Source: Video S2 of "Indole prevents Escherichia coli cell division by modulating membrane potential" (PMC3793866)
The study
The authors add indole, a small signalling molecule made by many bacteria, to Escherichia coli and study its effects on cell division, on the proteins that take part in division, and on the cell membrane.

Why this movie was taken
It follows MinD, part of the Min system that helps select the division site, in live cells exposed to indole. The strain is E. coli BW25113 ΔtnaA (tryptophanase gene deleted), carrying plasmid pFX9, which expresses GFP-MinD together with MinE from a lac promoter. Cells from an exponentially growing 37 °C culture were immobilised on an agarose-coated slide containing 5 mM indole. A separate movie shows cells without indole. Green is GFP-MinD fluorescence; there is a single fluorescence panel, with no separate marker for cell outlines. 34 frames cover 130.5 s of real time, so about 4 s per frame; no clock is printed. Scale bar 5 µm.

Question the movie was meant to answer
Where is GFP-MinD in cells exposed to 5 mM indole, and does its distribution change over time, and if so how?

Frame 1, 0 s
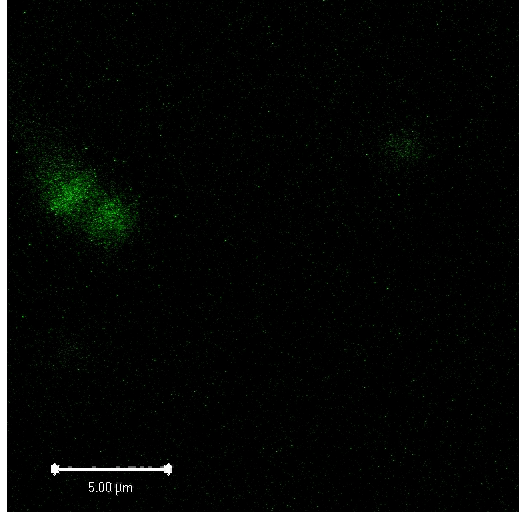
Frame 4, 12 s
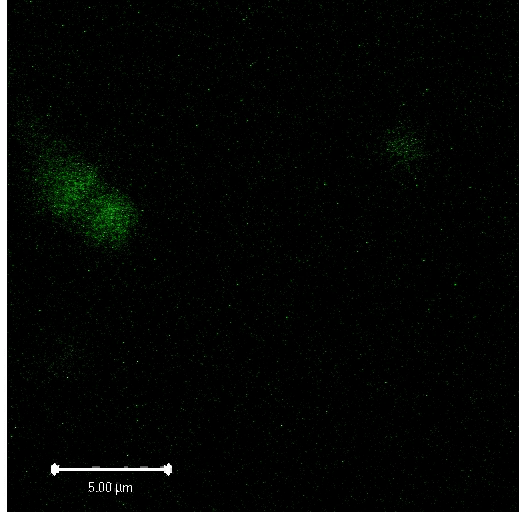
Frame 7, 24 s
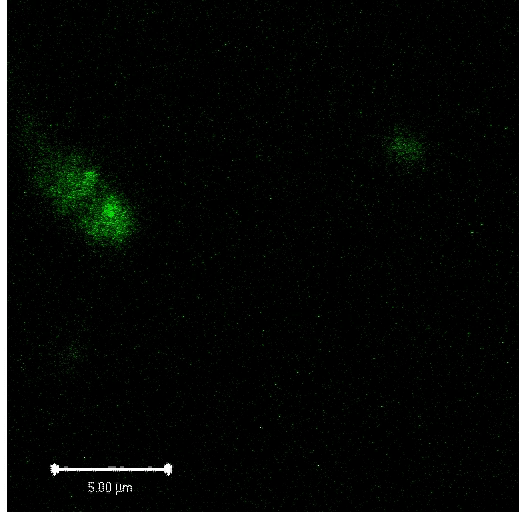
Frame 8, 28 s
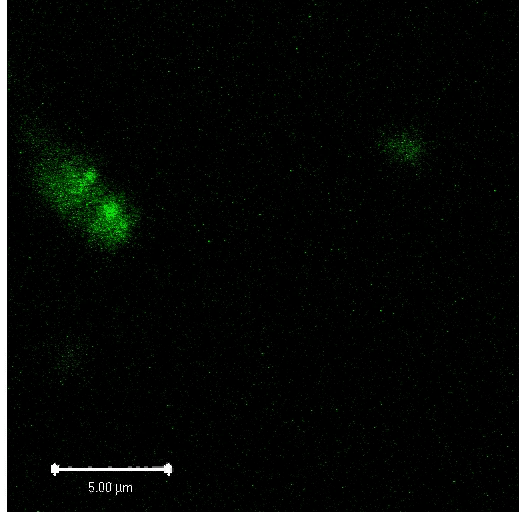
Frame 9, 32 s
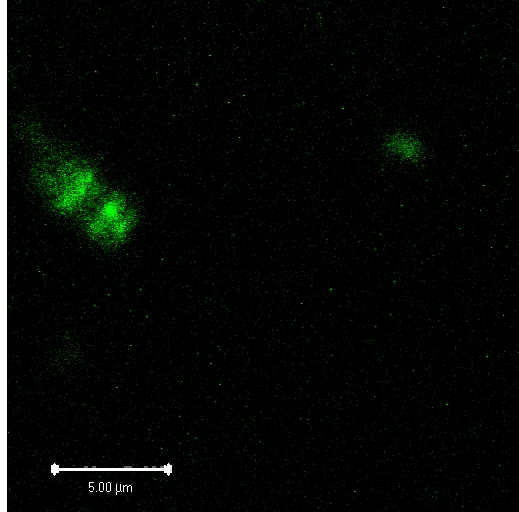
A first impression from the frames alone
MinD still alternates between the two ends of one band about every 40 s in 5 mM indole. Frames: MinD is densest at one end of the band at about 4, 40, 79 and 119 s and toward the other end around 24, 59 and 107 s, roughly a micrometre away. One end gains as the other fades, and neither empties. Established: MinE-driven release and cooperative MinD-ATP rebinding make such alternation, and it needs ATP hydrolysis and a membrane that can still be bound. Inference: in this cell indole may have slowed and flattened the Min cycle without abolishing it, so a first impression of static, filled patches would miss a residual oscillation. Room temperature alone could explain some of the slowing, and a rocking cell could mimic part of the movement.

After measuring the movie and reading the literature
One MinD patch still swings despite indole
In a film published to show that 5 mM indole stops the MinD protein from moving back and forth in E. coli, one of five glowing objects, about as long as a short cell, keeps shifting MinD between its two ends every 39 seconds.

MinD normally sweeps from pole to pole in E. coli. The source paper says 5 mM indole stops this and captions this movie as showing no oscillation. What matters most is missing: no membrane marker, MinE control, temperature or dose series. So what follows is a pattern seen in one object, not a measured effect of indole.

The pattern is real. In one of five objects, a band about 2.1 um long, the two ends trade brightness every 39.25 s (95% range 38.4 to 39.75 s) for 3.3 cycles without decay, explaining 90% of the variance. No shuffled or autocorrelated surrogate matched it, and a blind scan found the same place. The other four objects show nothing comparable; the neighbouring patch has a weak 41 s echo that may be spill-over.

A threefold brightness hump, shared by all cells, does not track the alternation (r about -0.15), and the distant cell does not move with it. Two fixed ends fit better than a sliding profile. Some measurements point the other way: both edges shift together, the band moves sideways by up to 2.3 px, its total also varies at 39 s, and its upper end is narrower when bright. The lower end's width shows no rhythm. A see-sawing cell therefore stays possible, at about 15%.

The likeliest reading, inferred, is a short cell lying crosswise in a clump and running a MinDE cycle. All nine segmented objects in the no-indole movie oscillate, at 19 to 29.5 s. This one is slower, but about 40 s is normal at room temperature, so slowing by indole is untested.

It does not clearly repeat. In the second indole movie none of 13 segmented objects is clear, and two clumped cells are ambiguous. The same analysis does recover this band when degraded to that movie's scale, length and dimness, so that negative has weight outside clumps.

The cause is open. Another study found two populations of cells under intermediate indole, which could explain a survivor; the source's own dye data show a single shifted peak at 5 mM, which speaks against it. Too little indole in the clump would serve as well.

Neither the text nor the figures opened (1, 2, 4) report the alternation. Slowed, weakened Min cycles before arrest are known for polycations and gentamicin (PMC2749335). What remains new is narrow: one object, in a movie captioned as lacking oscillation, appears to keep oscillating. Isolated cells with a membrane dye, controlled temperature and an indole series would settle it.

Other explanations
1. Rocking or see-saw tilt of a cell with static MinD: about 0.15, raised after the last check. For: edges move together, sideways shift, periodic total, upper end narrower when bright. Against: lower-end width has no 39 s term, two fixed ends fit better than a slide, the distant cell is still, and a regular non-decaying rocking is needed. Not excludable without a membrane marker.
2. Focus or gain drift: below 0.03. For: threefold brightness change. Against: one common hump unrelated to the asymmetry.
3. Noise: below 0.01.
4. A wandering indole-induced MinD focus: about 0.05. For: a compact upper-right spot at 20-28 s. Against: regular return to the same ends.
Within the favoured reading, not separable: (a) partial resistance to indole, (b) too little indole reaching the clump, (c) slowing by indole, light or room temperature. 39 s is 1.3-2 times the S1 periods, yet ordinary at room temperature.

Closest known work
Nearest: PMC2749335 (opened, passages). Polycations and gentamicin lengthen the Min period (one cell 32 to 89 s) and lower its amplitude before it halts; about 40 s at room temperature; light also slows it. Same: partial inhibition leaves a slower cycle. Differs: not indole or an ionophore. Left as new: one object that keeps cycling in 5 mM indole, in a movie captioned as showing none.
PMC3793866 (source, opened): same movie, opposite statement.
PMC10369030 (opened, passages): review of Min oscillation as a reporter; temperature dependence, CCCP effect; the indole paper is in its reference list. No residual oscillation in indole in passages read.
PMC8406135 (opened, passages): bimodal PMF-related responses to CCCP, TCS and indole; the passages read do not examine Min.
PMC3973702, PMC4557909 (opened, passages): repeat that indole stops Min function.
PMC13246001 (opened, passages): B. subtilis MinD, no MinE, no oscillation.
PMC3856364 (opened): no match for indole or membrane potential.
Strahl and Hamoen 2010 on CCCP: not readable here.

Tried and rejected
Alternation between A and B along the joined axis: none (R2 0.08 at 40 s). Automatic masks on the main movie lump A with B and miss the rhythm (R2 0.19); the same lumping could hide rhythms inside S3 clumps, so 0 of 13 is not proof for clumped cells.
S3 as a repeat: scan maxima 0.92 and 0.87 pass the shuffle limit, as does one isolated small object (R2 0.58, limit 0.43), but frames 10-23 alone fail. Axis kymographs give one slow pulse (R2 0.68) and a drifting patch (R2 0.40, limit 0.37), each barely two cycles; saturation in the clump centre reaches 47% and brightness steps are strong. Shuffles are lenient for slow drift. Not counted.
S3 as too dim to show anything: withdrawn; the power test recovers an A-like rhythm under S3-like conditions.
B as a second oscillator: passes shuffles, fails AR(1) (p 0.077), small amplitude, may be spill-over. Not counted.
Slowing by indole or light: not testable.

